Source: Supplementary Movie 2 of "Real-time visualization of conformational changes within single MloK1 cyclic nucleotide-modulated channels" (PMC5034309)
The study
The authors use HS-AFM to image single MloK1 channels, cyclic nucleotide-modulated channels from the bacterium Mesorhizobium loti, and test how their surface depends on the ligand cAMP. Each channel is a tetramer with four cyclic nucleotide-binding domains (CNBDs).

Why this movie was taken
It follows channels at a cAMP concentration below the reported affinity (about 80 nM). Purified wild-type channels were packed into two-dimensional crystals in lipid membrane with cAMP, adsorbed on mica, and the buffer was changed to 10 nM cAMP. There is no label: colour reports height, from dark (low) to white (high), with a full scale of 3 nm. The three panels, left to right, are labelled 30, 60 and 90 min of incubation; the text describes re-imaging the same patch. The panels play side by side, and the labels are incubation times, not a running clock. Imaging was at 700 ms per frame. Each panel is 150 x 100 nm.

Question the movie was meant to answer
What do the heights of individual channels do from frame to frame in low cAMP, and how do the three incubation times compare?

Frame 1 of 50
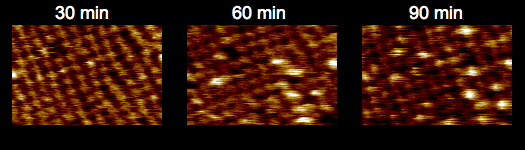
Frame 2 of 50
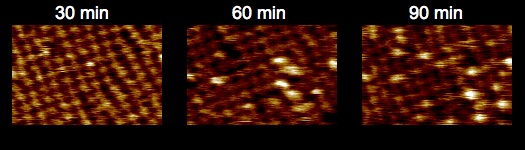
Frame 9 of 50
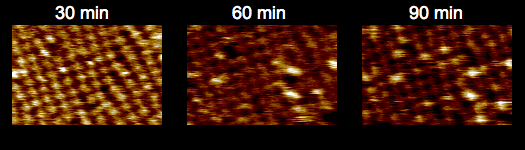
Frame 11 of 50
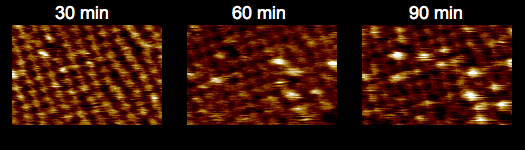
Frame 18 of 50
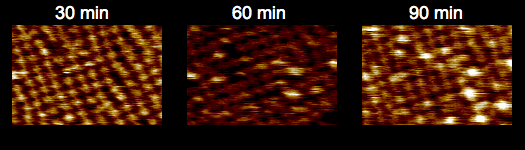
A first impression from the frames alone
Sites that flicker at 30 min stay flickerers at 90 min, while the steadily tall 90 min channels come from sites that were quiet. Seen by eye: the few channels that rise intermittently at 30 min are a vertical pair at upper left, one below and to their right, and one near the upper middle. They lie at about the same panel positions as channels that are only partly or intermittently raised at 90 min: the upper-left pair, the small bump beside the lower-left flickering channel, and the brief riser below and right of the tallest left-hand channel. The right-hand channels that stay tall in nearly every 90 min scan lie where the 30 min lattice looks ordered and quiet. Inference: early flicker may not be a first step toward the stable tall state. There may be two classes of channel, for example intrinsically loose or damaged ones that flicker throughout, and initially well-packed ones that later make a near-permanent change such as full ligand loss. The notes treat 30 min flicker as the start of one common process, and the summary's map correlation does not separate the classes.

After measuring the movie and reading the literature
Early flicker does not mark separate channel class
In one membrane patch followed at 30, 60 and 90 minutes in low cAMP, the handful of ion channels that flicker early usually end up raised, two of six standing tall, so flicker does not mark a separate kind of channel on this evidence, though the sample is too small to exclude two kinds.

The claim is that MloK1 channels flickering at 30 min in 10 nM cAMP are still flickerers at 90 min, that the steadily tall 90 min channels come from quiet sites, and that two classes may exist. The tests it needs are matching channels between panels, a per-site prediction test, and repeats in other patches. The first two were run; the third cannot be, because no second low-cAMP movie exists and the 100 uM control cannot be uniquely aligned.

The panels show one patch. The lattice alone, with tall and variable pixels masked, gives one best alignment. The reader's four early flickerers are real, and two more were missed. Their variance repeats between odd and even frames, and the 30 min variance map fits the 90 min variance map best at the true alignment. So active sites persist.

The reader is also right in part about fate: three of the four named sites are not steadily tall at 90 min, and five of seven tall groups showed no strong flicker in the 30 min clip. But one named site is tall in 92% of 90 min frames, and the right-edge flickerer in all of them. Of six strong flickerers, two end tall, three partly raised and one down; of 76 others, five, seven and 64. Flickering therefore predicts being raised (5 of 6 vs 12 of 76, p=0.001). Among raised channels the tall share is the same, 2 of 5 vs 5 of 12 (p=1.0). With five, a real difference could be missed.

Tall sites were not quieter than down sites at 30 min, but the apparent excess of variance depends on one or two sites and vanishes without them. 'Steady' is partly a display effect: tall centres reach the white limit, and simulated clipping removes much variance. 'Quiet' is partly a short window: the published map from about 500 frames shows more early flicker.

I tested whether late risers pass through a variable stage at 60 min. They vary more than down sites overall, but not clearly more than nine height-matched ones (p=0.30), so this is not established.

The paper already reports tracked blinkers growing taller and circles the same sites at all three times; its Fig. 5f shows tall channels with high variance. What is new is only the per-site count. One process with varied timing is the simpler account, about 65%; two classes remain possible. The cause, including ligand loss or damage, is untested here.

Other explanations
1. Two classes (lifelong flickerers vs intact channels that switch once). For: 3 of the reader's 4 sites are not steadily tall at 90 min; (45,53) stays variable and down; 5 of 7 tall groups lacked strong early flicker. Against: 2 of 6 flickerers become tall by 60 min; tall share among raised sites is the same (2/5 vs 5/12). About 20%; the test has little power.
2. Display clipping makes tall sites look steady. Shown to operate; among raised sites mean and s.d. anticorrelate (rho -0.67, p=0.003), while in Fig. 5f the tall cluster keeps s.d. about 0.3-0.6 nm. Very likely explains part of the 'steady' contrast, not the site persistence.
3. Short window. Fig. 3a's whole-movie (about 500 frames) 30 min s.d. map shows flicker this clip misses: a bright spot among the right-hand tall group and one near (89,119) that is tall at 90 min. Likely contributes to 'quiet'. By position the first spot sits beside, not clearly on, the tall bumps; my nearest site (55,96) is down at 90 min.
4. Misregistration: unlikely overall; locally possible, as eight pairs merged.
5. Scan noise: does not give site-locked split-half variance (r 0.72). Tip-aided ligand loss remains possible (paper, Fig. 3g).

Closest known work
Nearest, opened: PMC5034309 (source). Same molecules; blinkers reported to progress and same sites circled. Left as new: only the per-site count (5 of 6 flickerers raised vs 12 of 76) and the clipping check. PMC7744796 (passages opened): SthK has two pre-existing proline forms with different activation kinetics; similar static heterogeneity, different channel and method. PMC6162275 (passages opened): HS-AFM of SthK; passages returned did not describe site-by-site persistence. PMC7496922 (abstract only, not opened): tip can disrupt a weakened bond in DNA-origami assays; no channels.

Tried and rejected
Repeated frames: none evident, minimum difference 8.8 grey levels. Drift s.d. 0.15-0.34 px. Aligning on flickerers: rejected as circular. Spearman 30 min s.d. vs 90 min s.d. 0.18 (p=0.07) and vs 90 min mean 0.12 (p=0.25), 101 sites; 0.21 (p=0.06) and 0.22 (p=0.05), 82 groups; vs 60 min mean 0.14, p=0.17. The top six by 30 min s.d. have higher 90 min mean than random draws (1.18 vs 0.59 nm, p=0.003; 0.99, p about 0.02-0.03 without edge), but their 90 min s.d. is not clearly higher (p 0.08-0.10). Late-riser variance failed height matching (p=0.30). Excess 30 min variance of tall sites failed leave-out (p=0.13). Control registration failed.

